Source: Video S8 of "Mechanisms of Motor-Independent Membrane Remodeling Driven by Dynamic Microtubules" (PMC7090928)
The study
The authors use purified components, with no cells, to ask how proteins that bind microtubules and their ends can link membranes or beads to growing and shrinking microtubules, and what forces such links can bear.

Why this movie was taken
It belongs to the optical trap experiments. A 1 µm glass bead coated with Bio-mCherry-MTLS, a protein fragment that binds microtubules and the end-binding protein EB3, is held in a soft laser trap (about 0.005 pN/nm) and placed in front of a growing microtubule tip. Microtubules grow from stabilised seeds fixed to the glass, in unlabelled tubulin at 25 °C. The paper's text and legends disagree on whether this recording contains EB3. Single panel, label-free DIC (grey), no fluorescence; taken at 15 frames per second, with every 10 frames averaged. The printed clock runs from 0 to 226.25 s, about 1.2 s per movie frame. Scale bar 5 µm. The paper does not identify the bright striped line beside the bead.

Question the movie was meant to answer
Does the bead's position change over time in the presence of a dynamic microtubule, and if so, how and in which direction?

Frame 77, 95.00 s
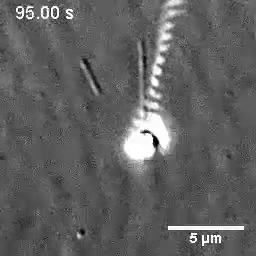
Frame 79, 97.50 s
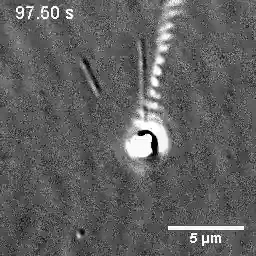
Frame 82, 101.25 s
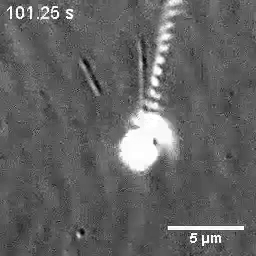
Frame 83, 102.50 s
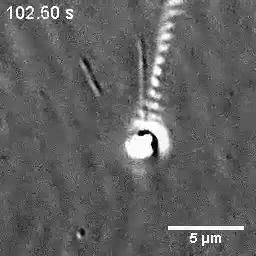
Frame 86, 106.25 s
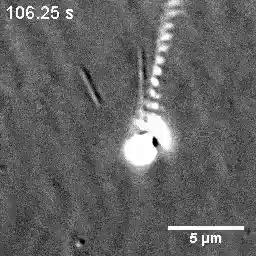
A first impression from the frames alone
Three regularly spaced bead disturbances, with the link apparently made only at the third. Seen: the bead's image swells and recovers three times, starting about 5-6 s apart and lasting about two frames each. After the first two it regains its old image. The glass is then advanced about 0.6 µm toward the bead, the third disturbance follows, the image stays altered, and the bead then follows the retracting glass. Inference: this order fits an operator testing for binding (test, test, move closer, test, pull back), which would date the attachment to about 106-109 s. Against simple release: a free 1 µm bead should wander far in a second, yet it stays centred, so any release was brief or partial, or the bead was confined.

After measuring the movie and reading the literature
Three bead blinks are probably trap-off binding checks
The trapped bead's picture swells three times within about 13 seconds and, after the third time, stays changed and moves with the glass, which fits the experimenter briefly releasing the bead to check whether it had stuck to the microtubule, a routine step described in an earlier paper from the same laboratory.

A bead coated with a microtubule-binding protein is held by a laser in front of a microtubule, and the reader noticed that its picture swells three times before it starts to move with the glass. The pixels of this single recording confirm it. The bead image departs from its quiet shape in six frames only, 77-78, 81-82 and 86-87. Glass position and neighbouring microtubule contrast are undisturbed in the first two events, and frame 86 is swollen although freshly coded. Focus, stage jolts and compression are poor explanations. With two intervals, 5.0 and 6.25 s, regularity cannot be tested.

The before/after claim mostly holds. On frames not used to build the test, the old image state is present in 30 of 30 earlier frames and in 5 of 5 frames between events, and the new state in 82 of 82 from frame 88 on. One measure disagrees: saturated area at frames 84-85 is already near its later level, so recovery after event 2 may be incomplete. The image has switched at frame 88, before the glass retreats. The glass then retreats 0.41 um and the bead follows by 0.33 um; when the glass advances 0.63 um the bead returns to the centre. A link is shown after event 3.

The cause is inferred. No shutter or stage log is available. The source does not describe the step, but its Methods cite ref 41 for trapping, and that paper says beads were 'confirmed to bind the microtubule with the trap switched off' and pulled bound beads with the piezo stage in controls. This makes an ordinary protocol step the best explanation. A change of trap power or polarising filter is the main rival: after event 3 sideways bead noise is higher, and the striped line shifts by about 0.2 px.

'Only at the third' is the weakest part. A pull-back followed event 3 but neither earlier event, so an earlier slack link was never tested. The bead's stillness during the glass advance does not settle it. The proposed fall in variance did not appear, but averaged noise before binding is already at the tracking floor.

One caution for readers: the paper says that upon binding the bead was pulled from the trap centre and returned. Here that first excursion and return track the stage. The later drops, at frames 115, 136-137 and 177, occur with the glass still and resemble Figure 7D. Figure 7E, named in the legend, shows a different field. The finding is real, procedural and already explained in kind, with little biological novelty.

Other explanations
1. Trap power or beam changed rather than switched off, for example inserting or turning the circular polarising filter that softens the trap (Methods): about 15%. For: image change lasts; sideways bead noise rises from about 0.05 to 0.08-0.16 px; the striped line, which does not move with the glass, shifts by about -0.2 px at frames 87-88 and creeps to -0.47 px. Against: images return after two events; following the glass still needs a link. It could accompany binding.
2. Microtubule tip or glass contact lifting or twisting the bead without operator action: about 8%. For: the tip lies at the bead; event 3 overlaps a stage move. Against: three abrupt events in 13 s and none elsewhere, none at the later drops at frames 115, 136-137 and 177.
3. Second particle or debris in the trap: about 5%. Against: three times, no approaching particle seen, image regained.
4. Focus, stage jolt, compression or splice: about 2%, against checks.

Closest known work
PMC5940359 (opened; ref 41 of the source), nearest: same bead/microtubule/DIC trap assay; binding confirmed with the trap switched off, stage used to pull bound beads, 8 fps averaged by 10. Differs: Ndc80 beads, stiffer trap; passages read do not describe repeated tests in one recording. PMC9675032 (opened): free bead attached near the growing end before each run; no trap-off step in passages read. PMC7090928 (opened): the source. Left as new: only the dating of this step in this one video.

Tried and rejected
Bead variance as a test of binding: came out against the reader's prediction. Averaged bead noise before the events (0.05 px) is at the floor set by the striped line (0.05-0.07 px) and rises afterwards, so the predicted fall cannot be tested here. Striped line as a laser-off indicator: its brightness is unchanged in events but its origin is unknown; my first description of it as unchanged was wrong in position, as it shifts slightly from frame 87. Bead position inside swollen frames: tracking fails (frame 82 jumps 8 px at correlation 0.64), discarded. Frames 1-16: block artefacts and large stage moves, unusable for the glass track.

